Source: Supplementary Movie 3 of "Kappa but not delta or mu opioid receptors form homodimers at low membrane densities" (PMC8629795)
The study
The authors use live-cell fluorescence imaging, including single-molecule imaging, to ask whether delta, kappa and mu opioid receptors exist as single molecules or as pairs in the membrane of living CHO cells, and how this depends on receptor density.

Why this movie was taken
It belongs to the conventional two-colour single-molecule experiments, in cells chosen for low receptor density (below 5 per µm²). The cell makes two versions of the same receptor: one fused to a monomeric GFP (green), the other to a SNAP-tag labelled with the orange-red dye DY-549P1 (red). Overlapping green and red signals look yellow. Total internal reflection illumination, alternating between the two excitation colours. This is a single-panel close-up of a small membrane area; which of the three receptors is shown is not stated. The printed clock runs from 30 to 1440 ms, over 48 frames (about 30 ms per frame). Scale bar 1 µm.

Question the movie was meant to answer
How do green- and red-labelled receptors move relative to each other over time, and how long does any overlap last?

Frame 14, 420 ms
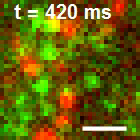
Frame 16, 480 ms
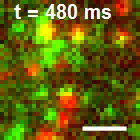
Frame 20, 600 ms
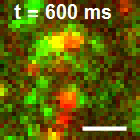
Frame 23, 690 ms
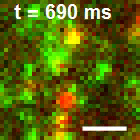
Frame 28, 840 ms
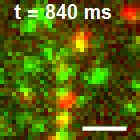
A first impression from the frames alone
Possible partner hand-off between two SNAP receptors sharing an mGFP crowd. Seen: the neighbouring SNAP receptor overlaps mGFP at 480-510 ms, separates by 570 ms with mGFP still just beside it, stays next to the first mGFP/SNAP contact at 600-630 ms, blurs with it at 660 ms, and one compact mGFP/SNAP spot remains near its site at 690 ms while most mGFP lies elsewhere. Inference: an mGFP receptor may have been exchanged through a brief complex of three or four receptors, or the second SNAP receptor may have rebound its first partner while the other SNAP dye bleached. Either would matter, because pair lifetimes from overlap alone would merge different partners. The overlap cannot distinguish these.

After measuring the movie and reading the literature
Two red receptors meet, one lasting pair remains
In one event in one movie, two red-labelled opioid receptors come within about 0.2 µm of each other in a patch rich in green-labelled receptors, one red signal is lost, and the red spot that is left carries green for another three-quarters of a second; the movie cannot show whether a partner changed hands.

What cannot be tested comes first. The green signal is clipped and crowded, the two reds blur together at 660 ms, and this is one event; so partner transfer, binding and the cause of the red loss are untested.

What is seen holds. Two SNAP-labelled receptors approach in the upper membrane, from 0.69 µm apart at 480 ms to 0.20 µm at 660 ms, and from 690 ms there is one. Red brightness falls by about one unit, though it partly recovers at 780 ms, so this is not a clean bleaching step. The right receptor has green within the paper's 213 nm limit in 3 of 3 frames at 480-540 ms, in 0 of 3 at 570-630 ms, and the remaining spot has it in 5 of 5 frames at 690-810 ms. Green stays unusually high there in 23 of 26 frames; a bright stationary red spot nearby reaches that level in 0 of 37, so crosstalk is not the cause.

Which receptor survived? The first reader's refutation, the left pair moving intact while the right dye is lost, is disfavoured but not excluded. Ordinary diffusion makes right survival about ten times likelier from endpoints and about fifty times with the 660 ms positions, falling to about five at unusually fast diffusion. The left spot is also the dimmer one at 660 ms. Against this, the green at 660 ms sits on the left spot, the account needs a new green neighbour at almost the moment a dye is lost, the diffusion value came from the survivor itself, and the discriminator names the left as lost in over half of simulated cases where the right was. I put right survival with a different green at about 0.5 and the intact left pair at about 0.35.

Rebinding of the first partner is unlikely, since that green appears to fade away. Direct exchange is at most a minor possibility: 0 of 3 other movies tested show it clearly above shifted green (3 of 29 gains in Movie 1, 0 of 3 in Movie 5, 1 of 2 in Movie 7).

The paper uses this movie as an example of very rare long overlaps, thinks them likely interactions, and elsewhere names bleaching, blinking and crossing tracks as confounds. The nearest opened result is reversible merging and splitting of D2 receptors. What is left is a caution about this one event: its long yellow signal may join two different red receptors, so its length need not be one pair's lifetime.

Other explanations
(1) Left pair moved intact and the right dye went dark, about 0.35. For: no new partner needed; green 68 nm from L at 660 ms is gone from there at 690 ms as green appears at the survivor. Against: green must jump about 0.36 µm in one frame, or the pair must split by 199 nm at 660 ms; motion odds above.
(2) Right receptor rebound its own first green, about 0.07. Against: that spot fades to height 26 and is about 0.36 µm away at 660 ms, but its track is inferred.
(3) Direct exchange in a three- or four-receptor complex, about 0.07, counted inside the best explanation. For: red separation falls to 0.20 µm with green beside it. Against: 0.2 µm is the optical limit; green is clipped and unresolved; 0 of 3 other movies show a clear excess.
(4) Crosstalk, drift or splice: not supported (0 of 37 control-spot frames reach the survivor's usual green level; that spot moves only a fraction of a pixel; even frame differences).
(5) Blinking or leaving focus instead of bleaching: not separable. Other unresolved identity swaps take the remaining 0.08 or so.

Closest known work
Nearest opened: PMC5018964 (passages): D2L receptors in CHO cells merge with doubled intensity and split again, dimer lifetime about 0.5 s. Same: reversible encounters in TIRF. Differs: a clean merge and split, other receptor, no partner identity in the passages read. What is left as new is only the suspicion, from one event, that one long overlap joins two red receptors.
PMC8629795 (source; opened): same movie; long yellow spots and crossing-track errors noted; no hand-off analysed.
PMC5913388 (passages): transient D2R dimers, 68 ms, bleaching-corrected.
PMC7125027 (passages): two-colour µOR homodimers, time constant about 1.8 s, so a 0.75 s pair is ordinary on that scale.
PMC4643199 (passages): chance co-localisation as main confound.
Search results only, not opened: PMC5923235, PMC5238433. Eight searches found no paper on direct three-body hand-off of an opioid receptor; not proof of absence.

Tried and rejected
Fits without a clipping correction gave unreliable amplitudes where emitters blend; censored fits replaced them. One emitter only at 660 ms fits worse than two (chi2 1276 and 1268 versus 1199 and 1213), although the simpler fit in a check separates them only weakly (dBIC 17). Raw green brightness cannot count green molecules because of clipping. The first local-peak script failed at the image edge and was corrected. Movie 1 has more gains of long green overlap than shifted green (29 versus 6-12), but only 3 of 29 start beside a second red; part of the excess may be missed detections. Shifted green is not a monomer control for the same cell.

